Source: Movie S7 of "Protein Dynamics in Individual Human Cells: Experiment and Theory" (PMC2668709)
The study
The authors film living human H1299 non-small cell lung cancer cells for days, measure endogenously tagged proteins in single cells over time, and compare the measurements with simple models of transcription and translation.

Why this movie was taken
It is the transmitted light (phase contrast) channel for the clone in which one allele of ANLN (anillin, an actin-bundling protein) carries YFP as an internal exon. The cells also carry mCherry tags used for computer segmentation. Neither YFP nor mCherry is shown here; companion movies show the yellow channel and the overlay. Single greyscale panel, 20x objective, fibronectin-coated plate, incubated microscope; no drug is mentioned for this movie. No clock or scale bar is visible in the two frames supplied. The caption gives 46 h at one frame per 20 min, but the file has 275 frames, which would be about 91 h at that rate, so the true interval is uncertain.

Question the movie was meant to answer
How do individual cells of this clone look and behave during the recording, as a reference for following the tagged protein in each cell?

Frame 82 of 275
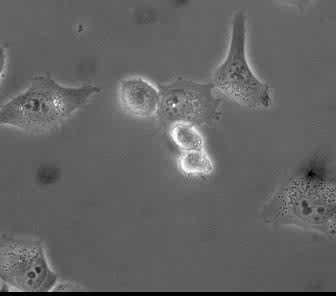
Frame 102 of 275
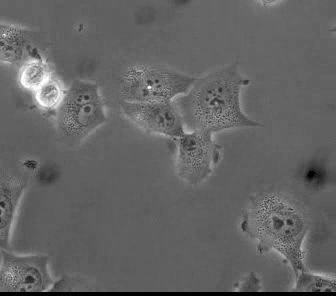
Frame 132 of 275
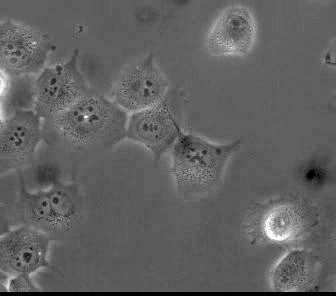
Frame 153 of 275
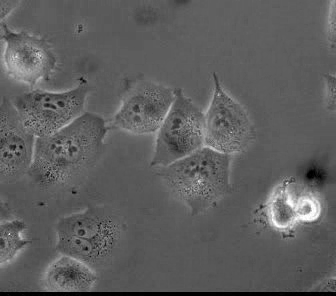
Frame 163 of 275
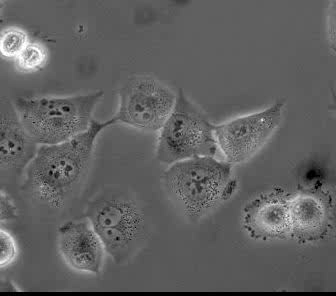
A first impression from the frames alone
A second lineage appears to complete a full cycle of about 160 frames, matching the 161 frames of the central sisters. The summary timed one lineage only. Following cells through the contact sheets, the upper daughter of the frame-102 division seems to stay in the left-hand group with dark, distinct nucleoli through 118, 132, 149, 180, 199, 212 and 233. It then thickens at 248, rounds by 258 and is cleaved by 262. That is about 160 frames, within a frame or so of the two central sisters (81 to 242), although no shared ancestry between the mothers is visible. The lower-right cell, apparently the same cell from early in the movie to its division at 150, would also fit a long cycle. Inference: this clone may have a narrow cycle time near 27 h at 10 min per frame, longer than the library mean cited in the notes (21 ± 4 h) but within its spread. Three cells are too few to measure variance.

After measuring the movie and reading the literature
Three cells share nearly equal division times
In one lung cancer movie, all three cells that could be followed from birth to division took 160 to 161 frames, but they come from only two births, so this does not show that the clone keeps unusually regular time.

The test this claim most needs, the spread of cycle times in more cells of this clone and in untagged parental cells, cannot be run from the supplied files. What follows is therefore a check of three cells.

The reader proposed that a daughter of the division at frame 102 lives about 160 frames, matching two sisters nearby, and that the clone may keep a narrow cycle time. The first part is correct. Its mother is one sphere at 101 and cleaved at 102. The daughter spreads, shows dark elongated nucleoli, stays recognisable among changing neighbours, rounds, and is cleaved at 262. I saw no swap. Both central daughters are born at 81 and cleaved at 242. So 3 of 3 timed cells took 160, 161 and 161 frames, from 2 births.

In the yellow channel, nuclear anillin falls after birth in all three, is lowest at 32-37 frames, and rises to division. This supports the tracks, but automatic tracking needed hand anchors, the left cell's level is much higher, and late values saturate.

The lower-right cell adds only a lower bound, since its birth is unseen. The left cell's sister leaves the field.

The paper contradicts itself on time: 46 h in captions, 92 h in Text S1, 20 min per frame in both. At 20 min these cells would take about 53 h, yet the ANLN tracks mostly end by about 22 h. I infer 8-10 min per frame, giving about 21-27 h. Two facts weigh against exactly 10 min: the YB1 movie has the same caption but 324 frames, and at 10 min the PRC1 and YB1 cells I timed are longer than the published means.

Close timing was not seen in the one PRC1 sister pair I timed: about 140 and 166 frames. One YB1 cell took about 172-176. These are other clones, so they do not refute narrowness here. Similar sister times are well known, and short recordings favour cells that finish in time. The library's cycle is 21 +/- 4 h. The third cell's agreement is most simply coincidence within a normal spread.

Seen: three cycle lengths in frames. Inferred: the interval and the coincidence. Untested: low variance, a slower clone, kinship of the mothers, or an effect of the tag.

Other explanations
1. Identity swap in the left group: about 2%, by near-continuous tracking; the YFP track agrees but shares some hand anchors.
2. A narrow cycle time in the ANLN clone: about 5%. For: 160/161/161. Against: only 2 independent births and censoring; spread in this clone untested.
3. The two mothers are related, so timing is inherited across cousins or more distant kin: about 8%. Their common ancestor, if any, is not filmed, and they divide 21 frames apart (81 and 102); untested.
4. Duplicated frames or time scaling making numbers coincide: rejected for duplication.

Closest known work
Nearest opened: PMC7018508 (passages): in human cancer and mouse ES lineages, sister cells have similar cycle lengths, and finite movies bias toward faster cells. Same: the sister agreement. Different: many cells, other lines. 
PMC3492413 (passages): the H1299 tagged library, mean cycle 21 +/- 4 h, examined clones 19 to 24 h. Same: cell line and method. Different: no statement on these cells; about 27 h lies above its clone range but within two SD. 
PMC2668709 (source, opened): SDs of +/-2 h for PRC1 and YB1, none for ANLN. 
What is left as new: only the three individual durations in one ANLN field, no new biology. 
PMC6303304, PMC12271079, PMC9822260 were seen only as search abstracts.

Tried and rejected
Automatic bright-sphere detection was usable in the main movie but fragmented in the brighter PRC1 movie, so those times come from eye tracking. Automatic YFP tracking slipped near mitotic neighbours and in a dim newborn, so hand anchors were added. The 2x-minimum anillin age failed for the left cell because its minimum is high and late values saturate. The lower-right cell was rejected as a full cycle. The left cell's sister could not be timed. Side observation, not pursued: the two daughters of the division at about 177 lose their visible boundary at 228-229 and look like one binucleate outline afterwards.

